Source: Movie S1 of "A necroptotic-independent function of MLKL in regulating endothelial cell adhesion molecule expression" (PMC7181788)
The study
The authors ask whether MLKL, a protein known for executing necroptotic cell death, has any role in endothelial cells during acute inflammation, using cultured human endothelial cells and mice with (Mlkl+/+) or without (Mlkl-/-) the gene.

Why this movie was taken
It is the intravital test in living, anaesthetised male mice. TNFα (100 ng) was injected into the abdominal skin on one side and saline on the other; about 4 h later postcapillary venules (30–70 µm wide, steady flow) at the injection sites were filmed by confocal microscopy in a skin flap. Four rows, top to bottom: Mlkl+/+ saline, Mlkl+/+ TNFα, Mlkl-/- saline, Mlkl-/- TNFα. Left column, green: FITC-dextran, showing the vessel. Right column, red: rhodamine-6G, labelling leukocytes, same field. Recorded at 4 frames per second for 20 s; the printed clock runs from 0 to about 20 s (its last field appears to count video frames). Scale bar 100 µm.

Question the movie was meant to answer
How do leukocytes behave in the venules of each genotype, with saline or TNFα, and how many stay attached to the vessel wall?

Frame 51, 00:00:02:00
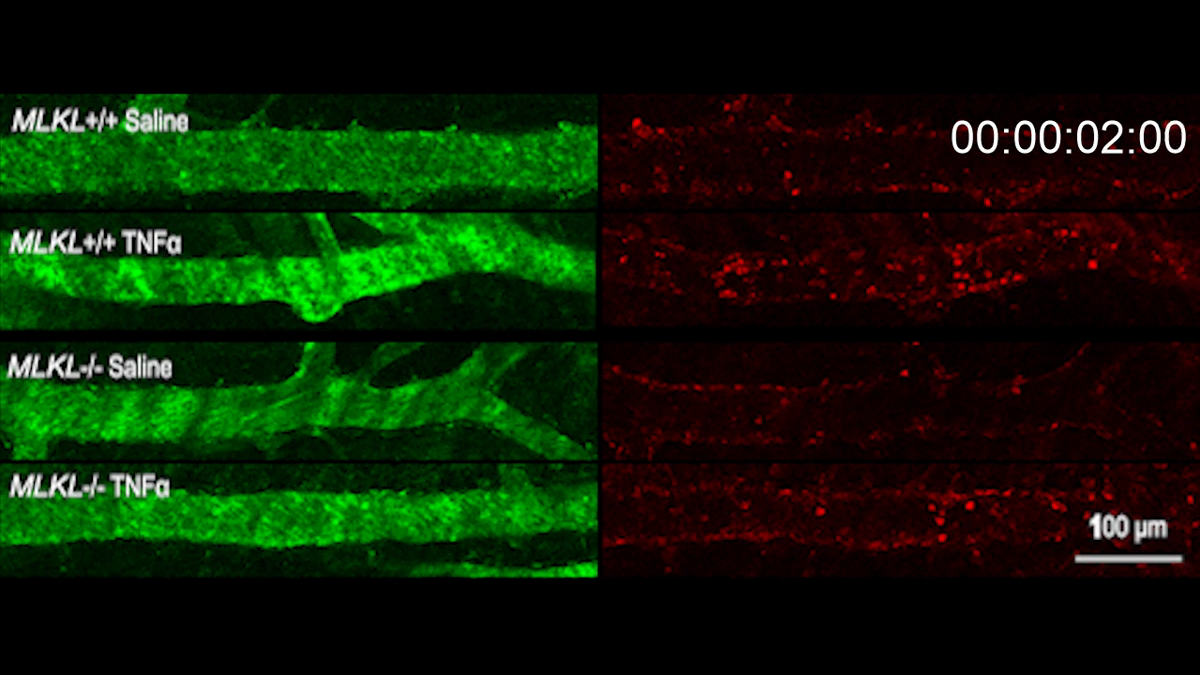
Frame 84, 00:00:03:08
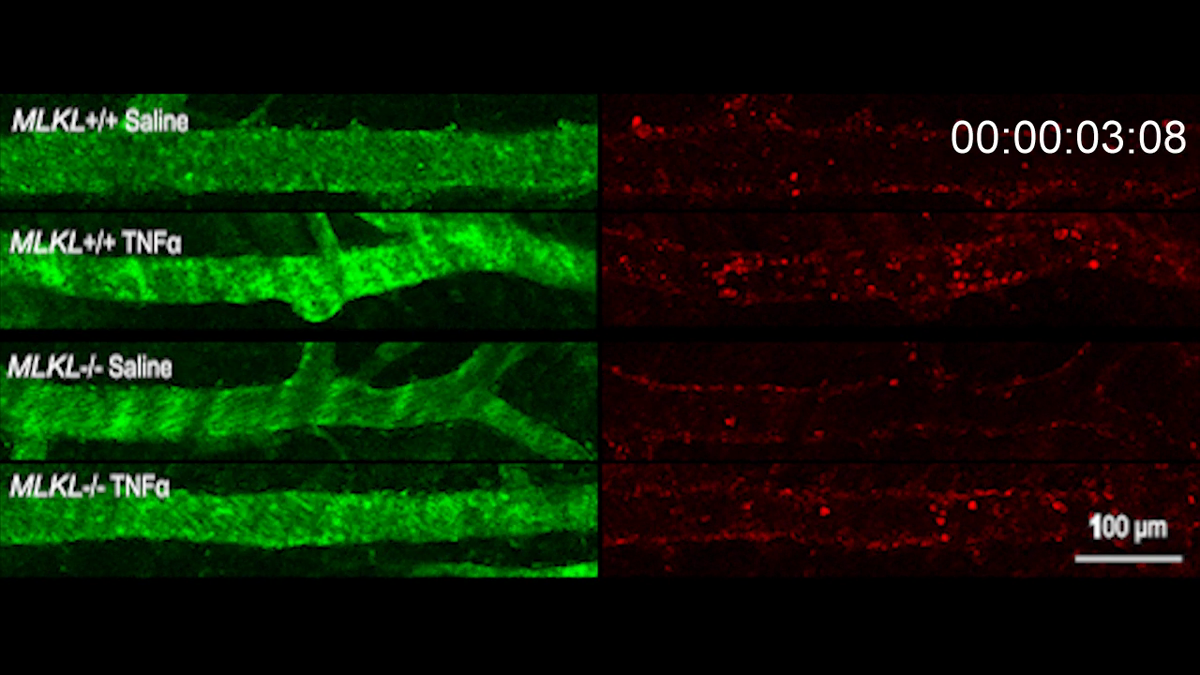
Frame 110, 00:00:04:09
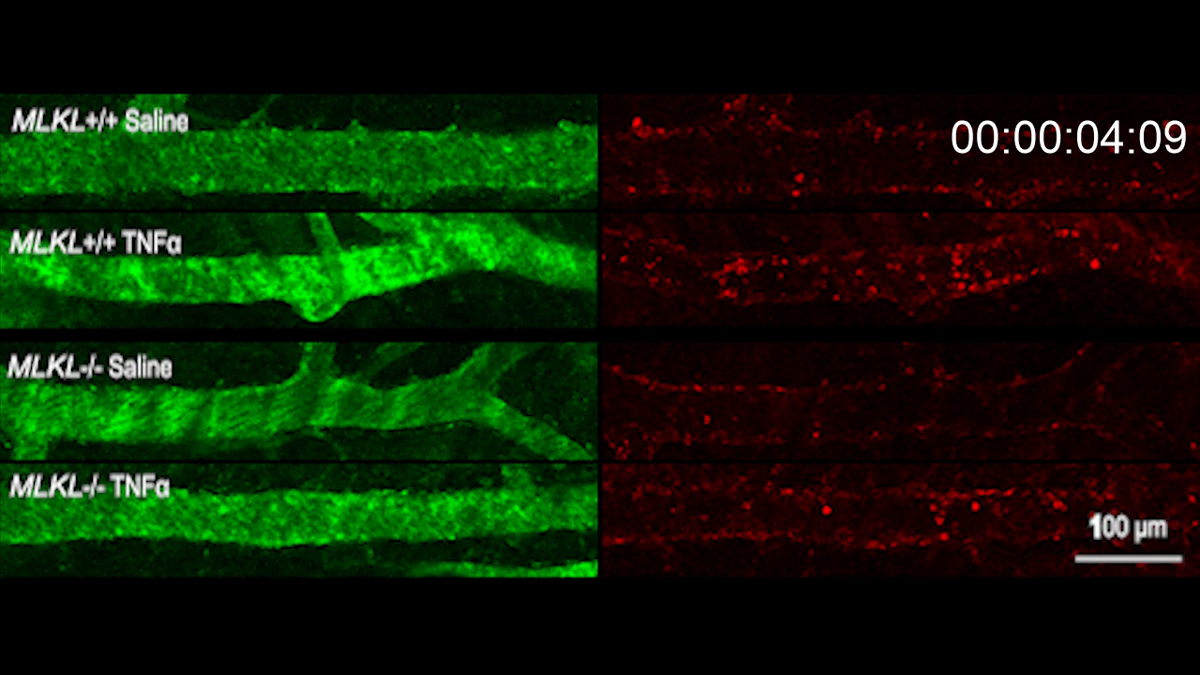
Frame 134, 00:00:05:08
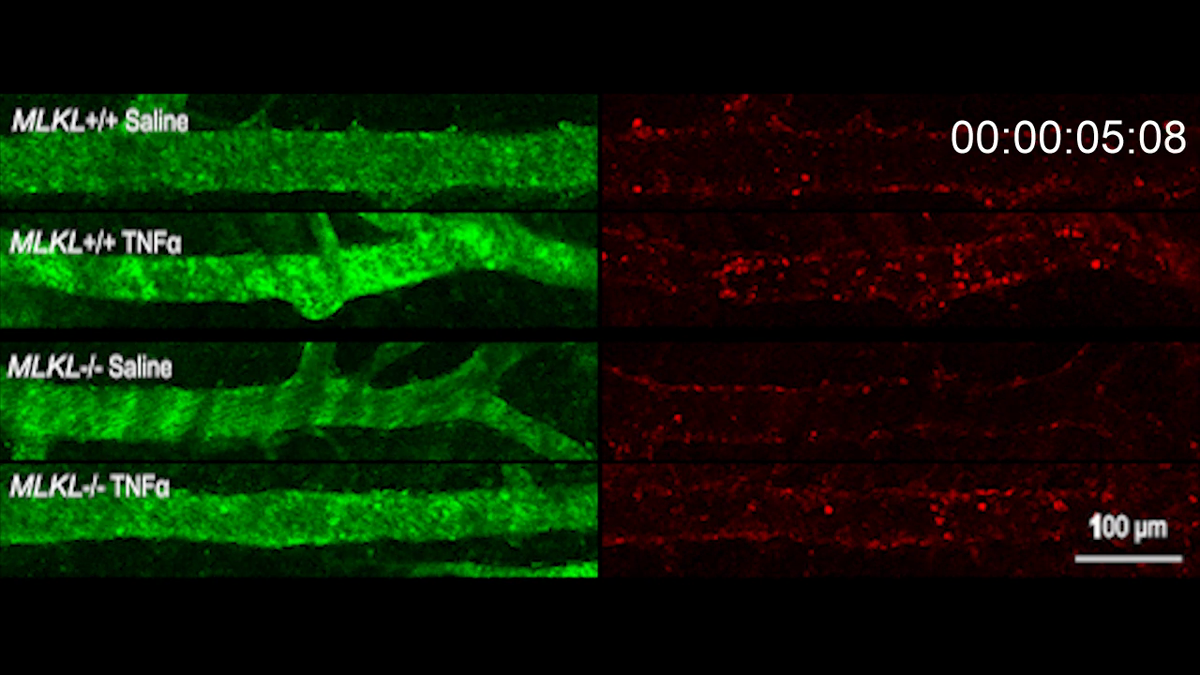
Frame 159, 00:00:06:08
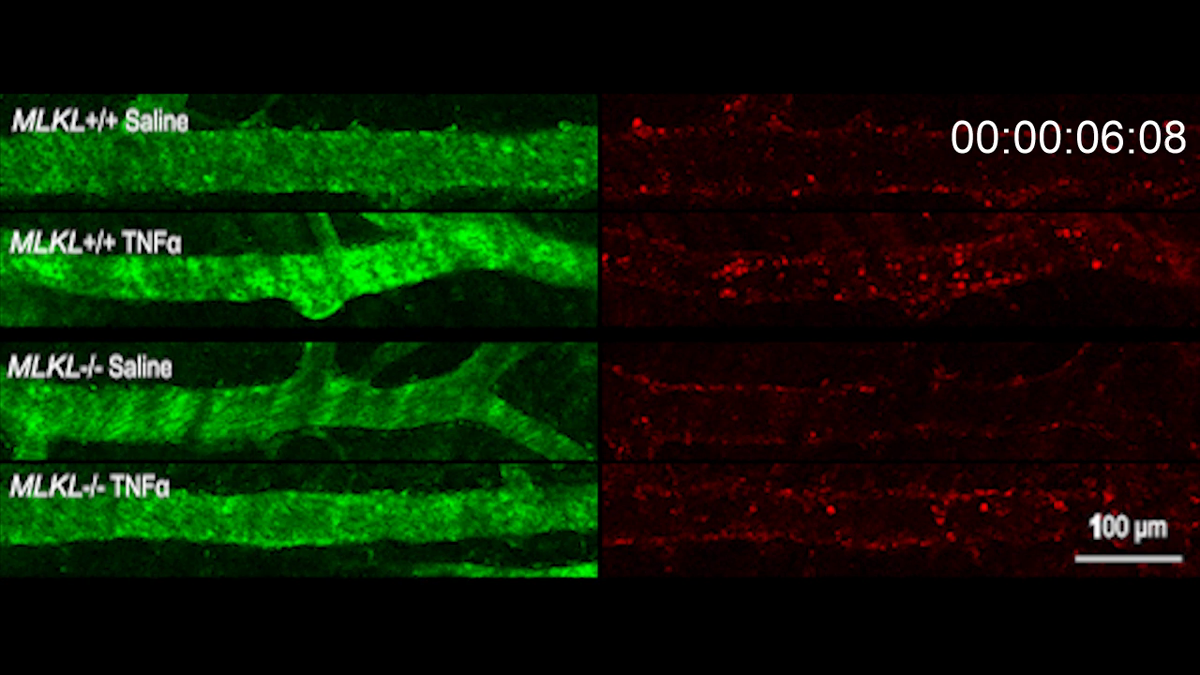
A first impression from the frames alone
Without MLKL, TNFα-exposed endothelium appears to slow leukocytes but seldom completes their arrest. The Mlkl-/- TNFα venule is not simply uninflamed. Its three main tracked cells moved 54-64 µm over the film (about 1-3 µm/s), several times slower than rollers in either saline venule (about 6-20 µm/s). At least one other cell stayed fixed throughout, while the Mlkl+/+ TNFα venule kept many nearly fixed cells in clusters. Known biology separates selectin rolling, slow rolling aided by E-selectin and partly activated integrins, and firm arrest. The inference is that TNFα signalling and some selectin display survive without MLKL while the step from slow rolling to arrest weakens. Reduced ICAM-1/VCAM-1 or poor leukocyte integrin activation would both fit. One venule per condition and unknown shear limit this.

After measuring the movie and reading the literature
Inflamed MLKL-null vein slows white cells, stops few
In one inflamed skin vein of a mouse lacking MLKL, 6 of 10 bright white blood cells rolled slowly along the wall and 2 stayed fixed, against 1 and 19 of 32 in one inflamed normal vein, but the movie cannot show whether the stopping step itself needs MLKL, because almost no stops were caught and blood flow was not matched.

The decisive tests, arrest rate at matched shear in many venules and endothelial deletion, cannot be made here: the film has one venule per condition and no shear. What follows describes two TNFα venules and two saline ones, not genotypes.

White blood cells roll along inflamed vessels, slow down and stop. The reader saw that cells in the Mlkl-/- TNFα venule mostly roll slowly. That is right. The three main cells moved 59-63 µm. Of 10 bright cells inside that vessel, 6 rolled at 1 µm/s or more, 2 crept and 2 were fixed; in the Mlkl+/+ TNFα venule 1 of 32 rolled, 12 crept and 19 were fixed. The rolling share differed in all four settings (p 0.0001-0.002). Tracked saline rollers went at about 7-20 µm/s. The mutant TNFα vessel thus lies between.

Several results cut against the stronger claim. The fixed share was clearly lower in only one of four settings (p 0.04; others 0.07-0.35). From the first start time, moving-cell speed did not differ significantly (p 0.06-0.12). Six small fast objects at 17-23 µm/s crossed the wild-type TNFα vessel, so not everything there is slow. I found one credible arrest in wild type and no clean one in the mutant: too few to compare.

Flow is unsettled. Skewed dextran texture suggests that flow in the mutant TNFα vessel was about twice that in wild-type saline, so slow rolling is unlikely to be mere slow flow. It also suggests about 2.8 times that in wild-type TNFα, which could itself explain faster rolling, but that number is unstable.

The paper already plots the partial response: about 27 adherent cells against 46, with a few in saline (Fig. 2g), with ICAM1, VCAM1 and E-selectin reduced rather than lost in cultured cells (Fig. 2b,c). Fig. S5 finds leukocyte receptors and static adhesion normal. Rolling speed was not in the passages read.

Faster rolling is what weaker endothelial adhesion predicts. The nearest paper, on αB-crystallin-null mice, reports it after TNFα (PMC3779083). New here is only a speed description in one Mlkl-/- venule. The observation is confirmed; reduced adhesion is supported by the paper; a selective block between slow rolling and arrest is untested. A practical caution remains: in 20 s films with no stated stationary criterion, slow rollers may be counted as adherent.

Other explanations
1. Flow or geometry difference between the two TNFα venules: about 30% as main cause. For: short-lag flow about 2.8 times higher in Mlkl-/- TNFα; the Mlkl+/+ vessel is branched with a bulge where cells cluster. Against: the Mlkl+/+ value doubles at longer lag; 6 fast chains at 17-23 µm/s in Mlkl+/+ TNFα v 2 at 7-9.5 in Mlkl-/- do not suggest slow flow in the former; the paper's counts over several mice agree in direction.
2. Venule-to-venule variation or choice of example: about 15%. For: one vessel each.
3. Selective loss of arrest with slow rolling intact (the reader's model): about 10%, overlapping with the best explanation. For: few fixed cells, 0 clean arrests. Against: fixed fraction not clearly lower, rolling is not like wild type but faster.
4. Leukocyte integrin defect: <10%. Against: Fig. S5 normal receptors and adhesion; activation under flow was not tested.
5. Film or tracking artefact for the difference: <5%. Shared time base, fixed wall spots, cells visible by eye. Brightness gain may differ between rows; tracker loses fast cells and can switch to static spots.

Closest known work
Nearest: PMC3779083 (opened, passages). αB-crystallin-null mice, TNFα, cremaster: ICAM-1/VCAM-1 lower, rolling velocity and flux higher, firm adhesion not significantly changed. It states that loss of ICAM-1, E-selectin or its ligands raises rolling speed. Same: weaker endothelial adhesion molecules and faster rolling after TNFα. Differs: gene, tissue, and adhesion falls in Mlkl-/-. Left as new: a rolling-speed description for one Mlkl-/- TNFα venule.
PMC5098908 (opened, passages): E-selectin plus ICAM-1 rolls neutrophils slower than E-selectin alone; 1.55 µm/s control, same range; flow chamber, no MLKL.
PMC3919751 (opened, passages): LPS slows rolling (7.3 µm/s) and raises firm adhesion; different stimulus and tissue.
PMC3203087 (opened, passages): TNFα, Icam1-/- cremaster, haemodynamics not different between groups; adhesion was reduced in RAGE-/- relative to wild type or Icam1-/-. A caution against crediting ICAM-1 alone.
PMC7181788 (source, opened): adherent counts only.
Searches with MLKL returned no rolling speed in Mlkl-/- mice.

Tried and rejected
Fragmented tracks as cell counts were replaced by cells counted once. Raw spot counts as adherent counts: rejected, because wall texture gives 10-13 fixed spots in saline venules. Automatic arrest scoring gave 2 hits in each TNFα row from the start and 1 v 2 from state 25 (cutoff 35); on viewing, only one Mlkl+/+ event was credible, so no rate is claimed. An earlier reading that one Mlkl-/- cell (x456) stood still and then rolled off is not kept as a release: it moved about 5 µm in the first 7 s, failed the stop-then-move rule, and its late track jumps to a static spot. Some speed classes at cutoff 35 include such switches. Long-lag flow estimates were too noisy in most rows. First registration script failed and was rerun.

